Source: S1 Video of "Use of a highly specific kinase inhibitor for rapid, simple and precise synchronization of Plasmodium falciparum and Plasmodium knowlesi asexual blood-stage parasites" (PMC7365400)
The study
The authors test ML10, an inhibitor of the parasite's cGMP-dependent protein kinase (PKG), on cultured blood-stage malaria parasites. PKG inhibitors were already known to hold parasites at a late schizont stage inside the red blood cell. They compare ML10 with an older PKG inhibitor, Compound 2.

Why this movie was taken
It follows parasites after ML10 is removed; a companion movie does the same for Compound 2. Tightly synchronised Plasmodium falciparum (strain 3D7) schizonts in human red blood cells were purified on Percoll, held in 30 nM ML10 for about 2 to 3 h, spun down, resuspended in warm inhibitor-free medium and filmed at 37°C. Single panel, DIC (transmitted light), no fluorescent marker, 100x oil objective. The label reads "ML10"; the printed clock runs from 0:00 to about 12:55 (min:s) and is marked "+15 min", apparently time since washout (the methods say imaging began 10 min after). The methods give 5 s intervals over 30 min; the interval in this clip is unsure. No scale bar.

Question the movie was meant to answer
What do the infected cells do after the inhibitor is removed, when, and how alike is the timing from cell to cell?

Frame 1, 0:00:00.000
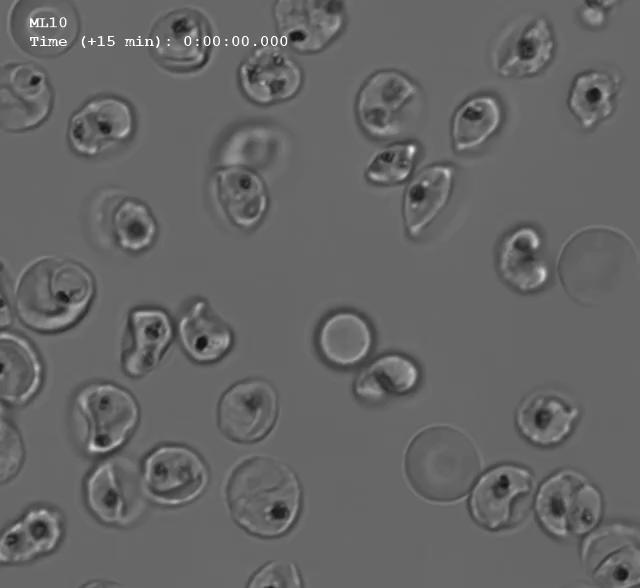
The cells filmed are human red cells carrying late *P. falciparum* schizonts. Each schizont normally divides into roughly 16 to 32 merozoites inside a parasitophorous vacuole, so two membranes, the vacuole's and the host cell's, stand between the merozoites and new red cells. In other work, rising cGMP activates PKG, which mobilises calcium and triggers release of the protease SUB1 into the vacuole. SUB1 processes merozoite surface proteins and SERA proteases; the vacuole membrane then breaks, and the host membrane and its spectrin skeleton give way. ML10 blocks PKG reversibly, so development can continue up to this gate. Washout asks how quickly, and how uniformly, the held parasites pass through it.

About 15 min after washout, most parasites still appear enclosed. Compact dark hemozoin, the crystallised waste of haemoglobin digestion, sits inside cells with continuous outlines, and I see no clear spray of free merozoites. Several hosts hold two pigment masses, probably double infections, and some parasites still fill only part of their host. Many hosts are angular or folded, as expected of depleted, remodelled cells. A few pigment-free cells, some very pale, are probably uninfected cells or ghosts. DIC cannot show whether PKG is already active, and individual merozoites are poorly resolved, so maturity is largely inferred from the preparation.

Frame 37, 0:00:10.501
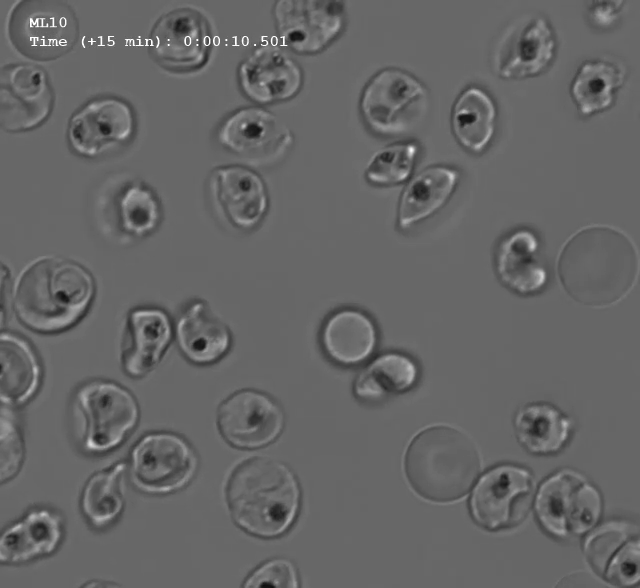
The parasites are still held behind both membranes: over these ten seconds no host ruptures and no merozoites scatter. What moves is whole infected cells settling and turning in the medium. The blurred cell near the centre of the upper field sinks into focus within about six seconds and proves to be an infected host with a compact hemozoin mass, so its apparent emergence is not egress. Below and to its left, another host goes from broad and folded to teardrop-shaped, and a lemon-shaped one swings round while its pigment stays central; both are probably stiff, already deformed cells seen from a new side.

This turning matters because, in other work, schizonts round up and their vacuole swells shortly before egress. A host that merely looks rounder here cannot be counted as primed unless it stays so. The silence fits a delay while PKG signalling and SUB1 processing run their course, but DIC cannot tell whether that has begun.

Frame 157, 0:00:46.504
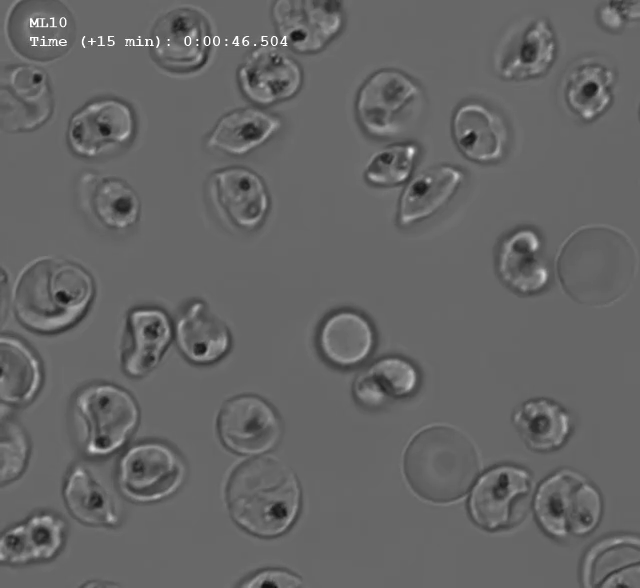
The schizonts are still held inside their hosts some 16 minutes after washout: in these 36 seconds no host bursts in clear view and no merozoites spread out. The oval infected cell in the upper right group shows why a single view misleads. It broadens to reveal a rounded parasite compartment with pigment at its edge, returns to a narrow oval, then broadens again within seconds. Swelling before egress would not be expected to reverse like this, so the cell is probably rocking. The teardrop-shaped host beside the two larger infected cells at lower left also swings round, its hemozoin still enclosed.

Other hosts keep their folds and crenations, so I see no sustained rounding yet. One infected cell at the lower right margin shifts and its pigment leaves view, so its fate is uncertain. The quiet fits signalling or proteolysis still running upstream of rupture, but equally some parasites not yet being mature enough to respond.

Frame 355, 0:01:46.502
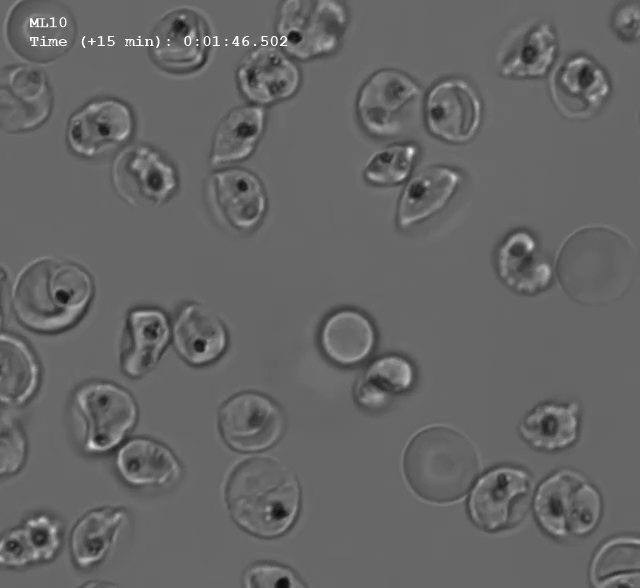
The parasites remain unreleased nearly 17 minutes after washout: over this minute no host bursts and no merozoites disperse. The informative change is in two infected cells, the knobbly one near the upper right edge and the one in the upper left that had a faint crescent. Each comes to show a lumpy, pigment-bearing parasite mass off-centre inside a thin, pale, rounded host outline. At least here, the knobbly contour I read as host crenation seems to belong to the parasite, probably packed merozoites. The pale surround suggests a host low in haemoglobin. These cells could be approaching egress, since host membranes become leaky shortly before rupture in other work, but both also turn and drift, so an existing arrangement may simply have come into view.

The oval infected cell narrows and broadens again as it drifts against its double-pigmented neighbour, supporting rocking rather than swelling. The lower-left teardrop host likewise turns over with its hemozoin still enclosed.

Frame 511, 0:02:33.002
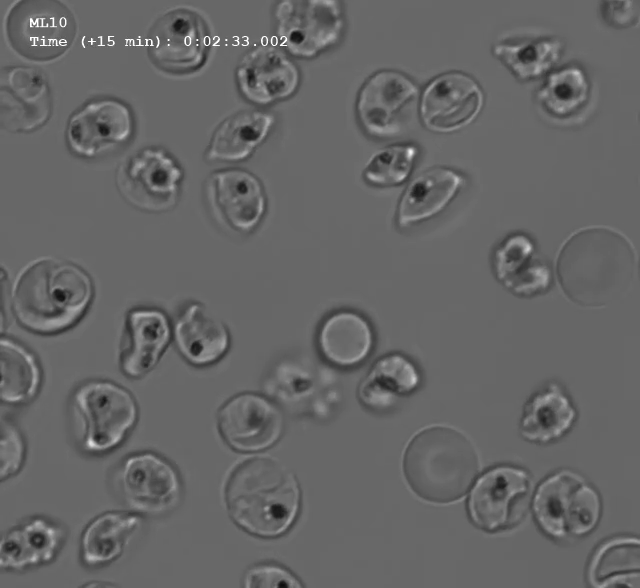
At nearly 18 minutes after washout, the first candidate for released merozoites appears, although no rupture is seen. Beside the smooth, pigment-free round cell near the centre, a faint blur sinks gradually into partial focus and shows a hemozoin clump with small, rounded bodies loosely spread around it and no clear host outline. These are probably merozoites and residual pigment from a schizont that burst out of focus. Because the group arrived by settling, its egress cannot be timed, and a blurred, knobbly intact schizont is still possible.

The two lumpy parasites in pale hosts remain enclosed. As each turns, its thin, round host outline stays around the mass, so the pale surround is a lasting property of the host, consistent with lost haemoglobin, but its onset was not filmed. The oval lower-left cell broadens, narrows and broadens again, and the crescent-bearing host rotates with its contents, so neither is swelling. Most parasites here have not yet passed the egress gate.

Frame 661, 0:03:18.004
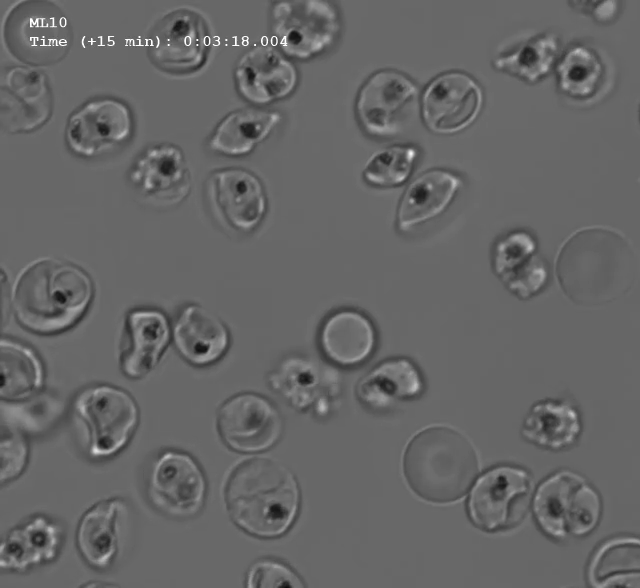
The parasites remain held about 18 minutes after washout: no host ruptures and no merozoites spray out over these 45 seconds. The upper-left parasite in the pale host turns to show small knobs ringing a central hemozoin clump, with the thin host outline still visible on one side. This is how a segmented schizont should look, with merozoites around a residual body, so this parasite is probably structurally mature and waiting on signalling or membrane breakdown. The knobbly cell at lower right turns to a similar rosette.

The candidate released group near the centre sharpens as it settles. Its pigment and rounded bodies show no clear enclosing outline, but they stay clustered. Merozoites that stuck together after release would fit, as would a damaged or still-enclosed schizont, so egress remains unproven.

The lower-left cell with two pigment masses drifts, broadens and narrows again, probably turning rather than swelling. A blurred body entering at the left margin is too defocused to identify.

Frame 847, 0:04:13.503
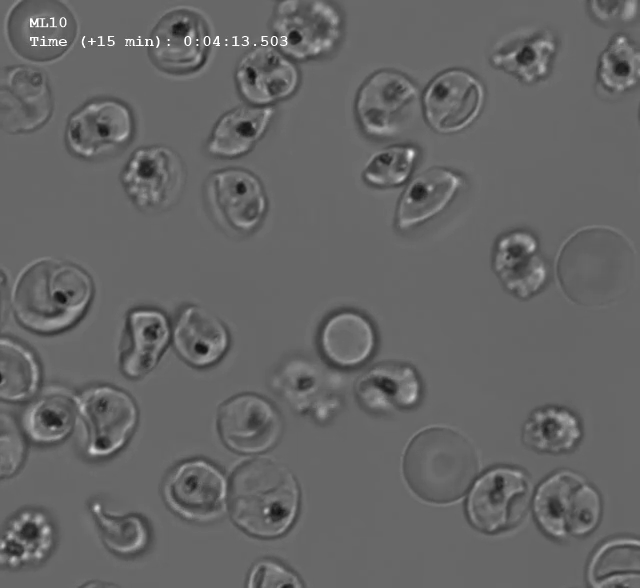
The parasites remain held about 19 minutes after washout: no host bursts and no merozoites disperse over these 55 seconds. The double-pigmented parasite mass at the lower-left edge changes from an elongated, knobbly shape into a rounded rosette between about 3:42 and 4:00, then holds that form to the end of the interval while bead-like bodies, probably merozoites from one or two segmented schizonts, stand out around its hemozoin. The rocking hosts reversed within seconds; this rounding does not, so a pre-egress change is now likelier than a new viewing angle, though turning is not excluded. In other transmitted-light work, a sudden gain in merozoite visibility marks vacuole rupture (PMC8167364).

The upper-right rosette drifts away from its neighbour and its pale host outline becomes hard to see, yet its merozoite-like knobs stay together, so rotation is likelier than host rupture. The nearby teardrop host turns through a narrow profile to show a tail, as a stiff, deformed red cell might. The blurred body at the left margin settles into view as an infected cell with enclosed hemozoin. The candidate released group defocuses without spreading, so its egress remains unproven.

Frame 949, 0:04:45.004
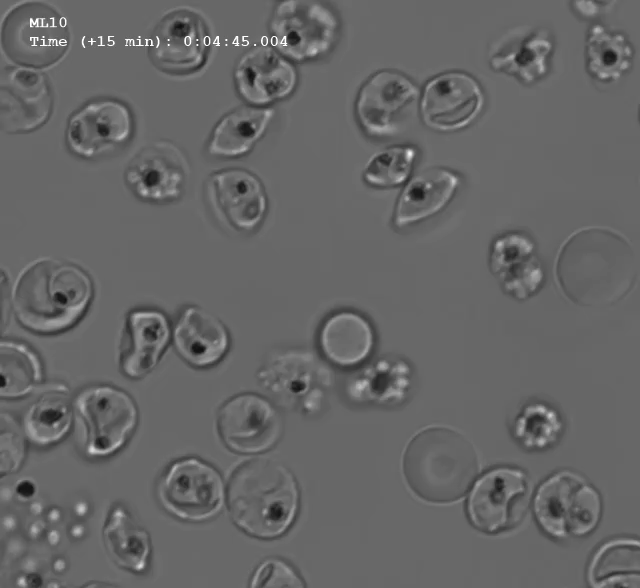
The first schizont clearly passes the egress gate, about 19.5 minutes after washout. The double-pigmented rosette at the lower-left edge holds its rounded form until about 4:27, loosens and elongates by 4:28, and by 4:34 its merozoites are scattered as separate bodies. They keep spreading more slowly, leaving two hemozoin masses, which supports two parasites in one host leaving together. Final membrane failure thus takes seconds after minutes of waiting. In other work, stored tension in the host membrane helps throw merozoites outward as it tears and curls back; DIC does not resolve that here. This parasite's ML10 block was evidently reversible, and its earlier rounding now looks more like a pre-egress state than mere turning.

Two more parasites change form in the last six seconds without releasing anything. The knobbly one beside the uninfected ghost at lower right draws in between 4:39 and 4:42 to a compact ring of sharply separate merozoites. The smooth, two-lobed infected cell below the pigment-free round cell becomes a cluster of beads around hemozoin between 4:40 and 4:45. In other DIC work such a sudden gain in merozoite visibility marks vacuole rupture (PMC8167364), so both are probably past that step and held only by the host membrane. Most neighbours stay enclosed, so timing already differs between cells.

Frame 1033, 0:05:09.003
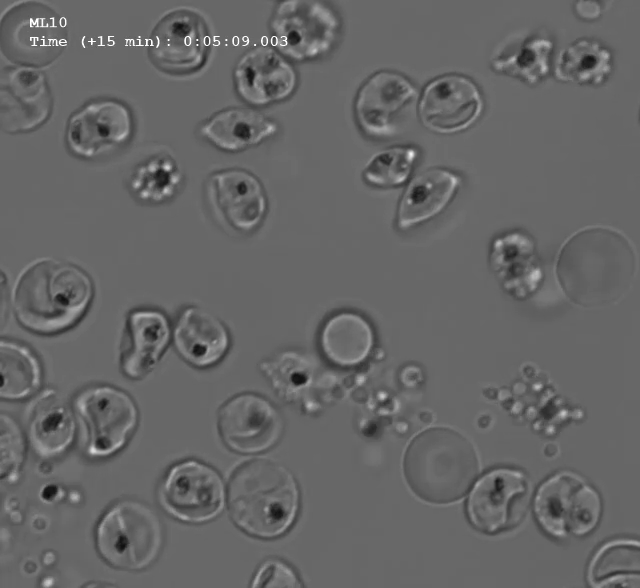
Two more schizonts pass the egress gate about 20 minutes after washout. The compact ring beside the uninfected ghost at lower right holds until about 4:55 and is a loose, spreading cluster by 4:57. The beaded cell below the pigment-free round cell keeps its merozoites together until 5:03, then scatters them by 5:06. Each had turned from a smooth or knobbly mass into sharply separate beads about 15 to 20 seconds before opening. That change was therefore very probably the pre-egress step, not rotation: in other work the vacuole breaks first, making merozoites suddenly visible in DIC (PMC8167364), and the leaky host membrane then fails. The second release also leaves a ring-shaped body somewhat wider than a merozoite, perhaps resealed membrane.

The upper-left parasite is following: between about 5:03 and 5:09 its merozoites sharpen into a ring of separate beads around the hemozoin. Its pale host outline becomes fainter and closer to the merozoites but can still be traced as a thin arc, so only the vacuole has probably gone. The earlier candidate released group still clings together, unlike these true releases, weakening that reading. Three clear exits within about 40 seconds suggest clustered timing among mature schizonts, while most cells remain closed.

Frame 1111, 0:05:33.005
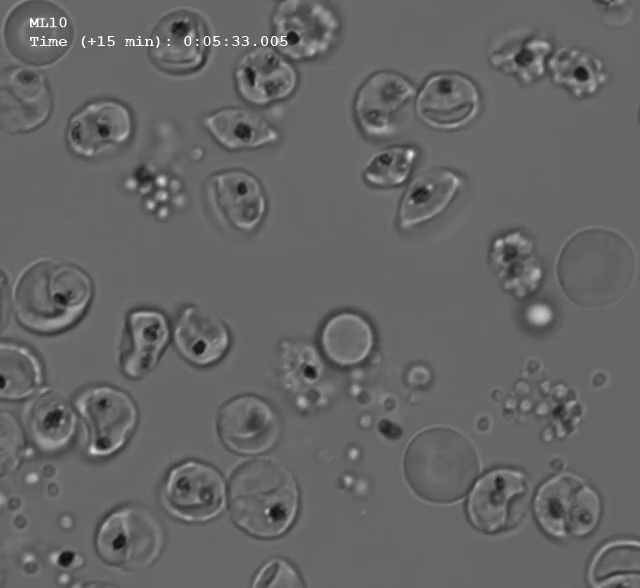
A fourth schizont passes the egress gate about 20.5 minutes after washout. The upper-left parasite keeps its merozoites tightly ringed around its hemozoin until 5:30; its thin host outline, faint but traceable beside the ring until then, bows outward at 5:31, and by 5:33 the merozoites are separate bodies with the pigment at the edge. Here DIC does show the order: sharply separate merozoites came first, by about 5:09, and stayed inside an unbroken host outline for some 20 seconds before that outline failed. This fits vacuole breakdown followed by host rupture, with only the host membrane seen directly.

The merozoites below the pigment-free round cell keep drifting apart while their hemozoin stays one compact body, as residual waste left behind should. Small bodies, probably merozoites, lie near that round cell, but its outline stays smooth, so I see no invasion. Four clear exits now fall within about a minute, yet the double-pigmented parasite mass beside the large ghost and most others remain together, so the release is clustered but not simultaneous.

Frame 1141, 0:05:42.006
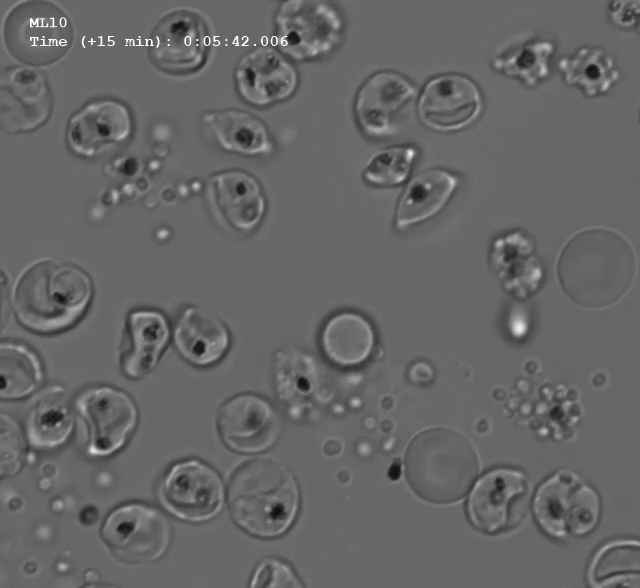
The fourth schizont's merozoites separate fully over these nine seconds: bodies still grouped beside their hemozoin at 5:33 are strewn several merozoite widths apart by 5:42. The pigment clump stays compact. This confirms egress rather than a shifting view. Some merozoites come near the infected cell below them, but I see no lasting attachment or invasion.

Dispersal varies even after the gate opens. Merozoites from the lower-right release remain clustered around their hemozoin about 45 seconds on, while those below the pigment-free round cell have scattered, and their waste pigment tumbles free to the edge of the ghost. The clustered merozoites may be stuck to each other, to membrane remnants or to the glass.

The right-hand rosette of the upper-right pair now shows its merozoites more separately, projecting around a central hemozoin clump. It may be loosening towards release, but rotation could also expose them. No fifth release is clear; the double-pigmented rosette beside the large ghost still holds together.

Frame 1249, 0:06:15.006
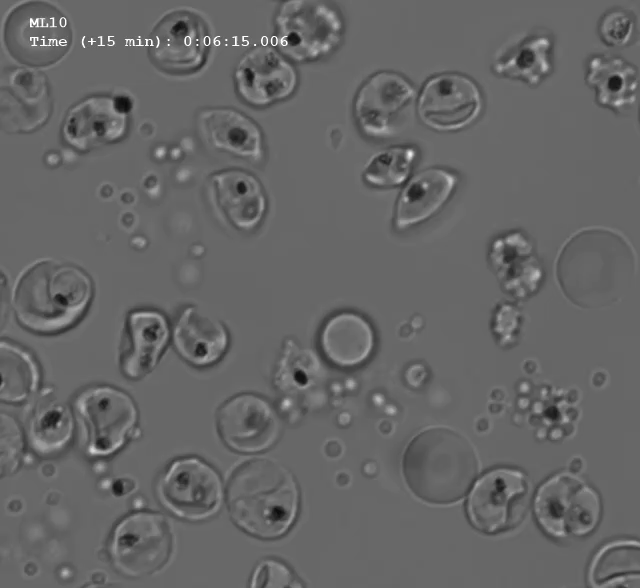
No fifth schizont clearly passes the egress gate in these 33 seconds, about 21 minutes after washout, so a short pause follows the first four releases. The right-hand rosette of the upper-right pair drifts away from its neighbour with its merozoites still ringed around the hemozoin, so my suggestion that it was loosening looks weaker. The double-pigmented rosette beside the large ghost also holds.

The merozoites from the fourth release keep spreading in scattered directions and through different depths. With the energy of rupture spent, this is probably Brownian motion and slow flow. Their hemozoin, still one compact clump, drifts onto the infected cell above and stays at its edge. One merozoite rests against the infected host nearby from about 5:58 to 6:09 but has left by 6:15, so contact was transient; I see no invasion. The lower-right release remains clustered around its pigment. The blurred body below the double-pigmented rosette settles into a small knobbly mass without clear hemozoin, whose identity is uncertain.

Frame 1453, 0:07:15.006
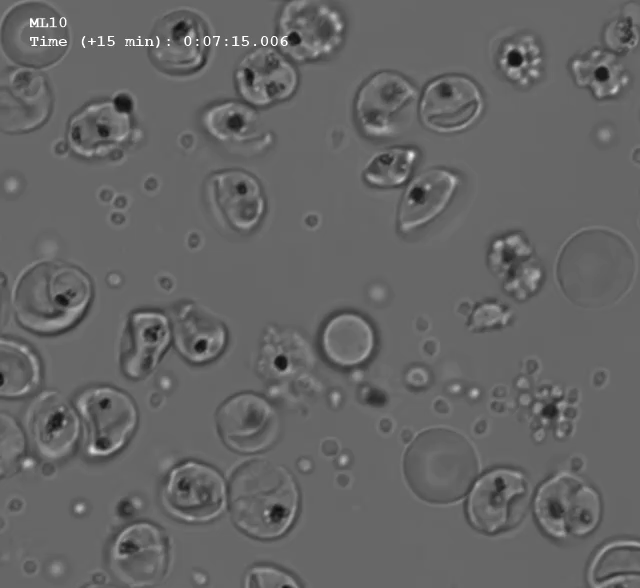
No further schizont clearly passes the egress gate in this minute, about 22 minutes after washout, so the first burst of four exits is followed by a pause of about 100 seconds. One held parasite now visibly advances. The left-hand one of the upper-right pair, angular inside a pale host since the start, begins to lose its corners at about 7:00 and by 7:13 to 7:15 is a compact, rounded cluster of separate merozoites around its hemozoin. Earlier exits followed this same change within half a minute, so it has probably broken its vacuole, although rotation could contribute. Its partner and the double-pigmented parasite beside the large ghost also show merozoite-like knobs, but their outlines have stayed scalloped or two-lobed for minutes and have not drawn in to a tight ring. Being segmented is therefore not the same as being committed to leave.

The ragged candidate group near the centre keeps its pigment in a pale, granular mass that never disperses. I now think it is more likely a damaged or degenerating schizont than a productive release.

Freed merozoites keep drifting, some touching the upper-left infected cell, without visible invasion. The lower-right brood remains clustered over two minutes after opening, probably stuck to remnants or glass.

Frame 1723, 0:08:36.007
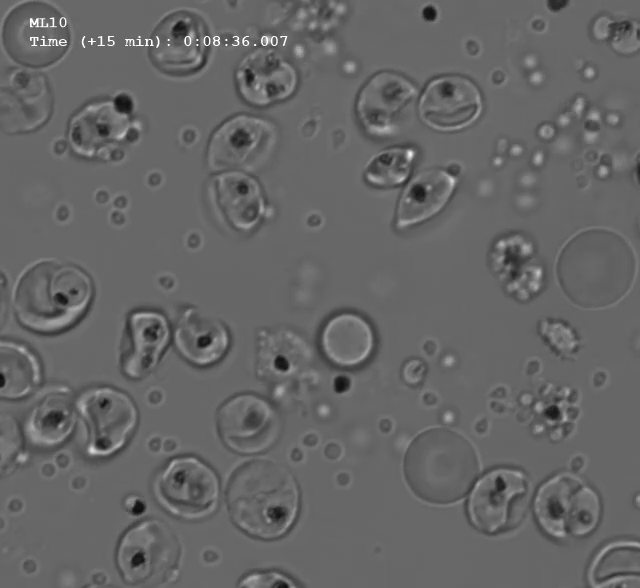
Three more schizonts pass the egress gate about 22.3 to 23 minutes after washout, ending the pause and bringing the clear exits to seven. The left-hand parasite of the upper-right pair scatters between 7:15 and 7:17, seconds after its merozoites became separate. The large knobbly parasite at the upper edge turns to crisp beads from about 7:21 and opens at 7:33 to 7:35. One compact hemozoin clump tumbles out; the second darker mass seen inside before opening, perhaps a second parasite's, is not clearly followed. The right-hand parasite stays scalloped until about 7:39, draws in between 7:42 and 7:54 to a tight ring of beads, and bursts between 8:04 and 8:06.

Each exit thus repeats one sequence: a long, variable wait, then separation of the merozoites, then rupture within about 25 seconds. The right-hand parasite had looked segmented for minutes before its sequence began. The spread in timing therefore lies mainly upstream, probably in maturity, PKG signalling or the proteolysis that breaks the vacuole, rather than in host rupture. The double-pigmented parasite mass beside the large ghost still holds.

From 8:09 one probable merozoite rests at the tip of the lemon-shaped infected host. It may be attached or only settled on the glass beside it; I see no invasion.

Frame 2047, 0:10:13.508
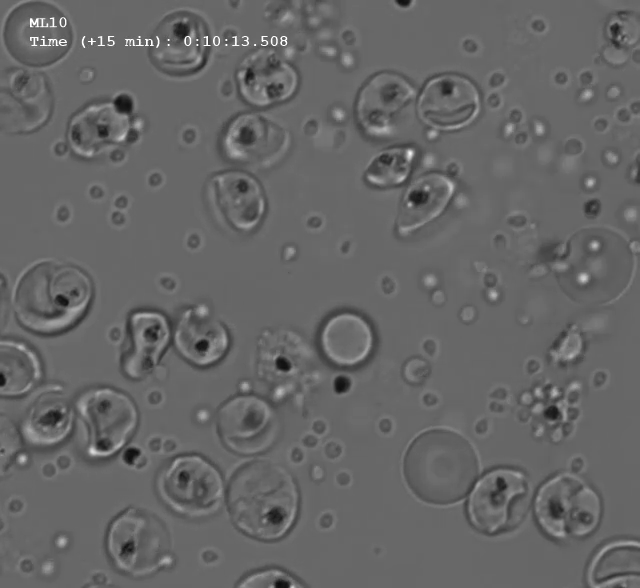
The eighth schizont passes the egress gate between 8:45 and 8:48, nearly 24 minutes after washout. The double-pigmented parasite mass beside the large ghost keeps its two scalloped lobes until 8:34. Between 8:36 and 8:38 both lobes turn together into one rounded mass of separate merozoites, and under ten seconds later the brood scatters. If bead separation marks vacuole rupture, the two parasites' vacuoles failed within about two seconds of each other, or they shared one. The minutes-long hold, followed by both steps in quick succession, again places the variable delay before vacuole breakdown, though DIC cannot say which step was slow.

Some merozoites and pigment drift across the ghost at other focal depths, and I see no entry. The probable merozoite at the tip of the lemon-shaped host has stayed about two minutes, but it keeps its place on the glass while the host rocks by a few tenths of a micrometre beside it. It is more likely settled there than attached, as many freed merozoites now lie still on open glass.

No ninth exit follows by 10:13. Most cells still closed lack a clear rosette, so the ready pool may be nearly spent. One upper-centre parasite now sits to one side of a pale host, but turning could explain that.

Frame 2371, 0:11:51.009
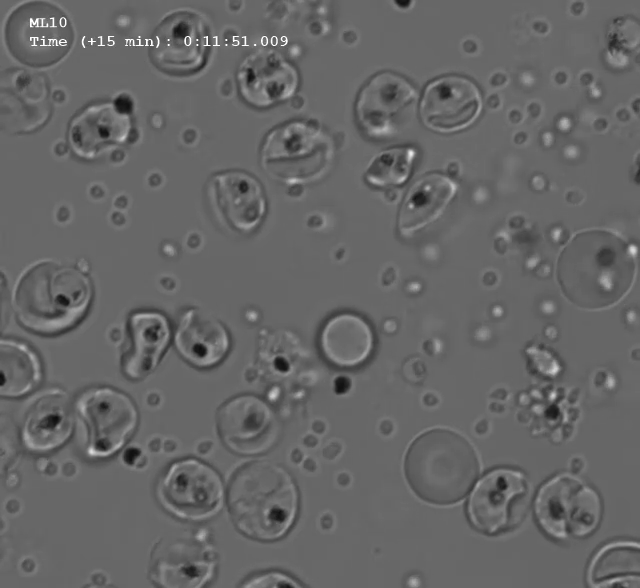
No ninth schizont passes the egress gate in these 97 seconds, nearly 27 minutes after washout, so the pause since the eighth release has reached about three minutes. The remaining parasites are probably mostly too immature to respond, rather than still blocked by residual ML10. The upper-centre one supports this: as its cell drifts and turns, the parasite takes up only about half of the host, bounded by a sharp edge, with the pale host outline intact. That makes its earlier off-centre look a matter of orientation. Many neighbours likewise keep folds and show no merozoite ring, though some could be damaged.

Freed merozoites and a hemozoin clump drift across the pale ghost without denting its outline, so they are probably passing above or below it. The merozoite at the lemon-shaped host's tip remains outside after more than three minutes and still does not follow the host as it rocks, so it probably rests on the glass. In other work merozoites lose invasive ability within minutes, and purification left few uninfected cells here, so the lack of visible invasion says little about ML10.

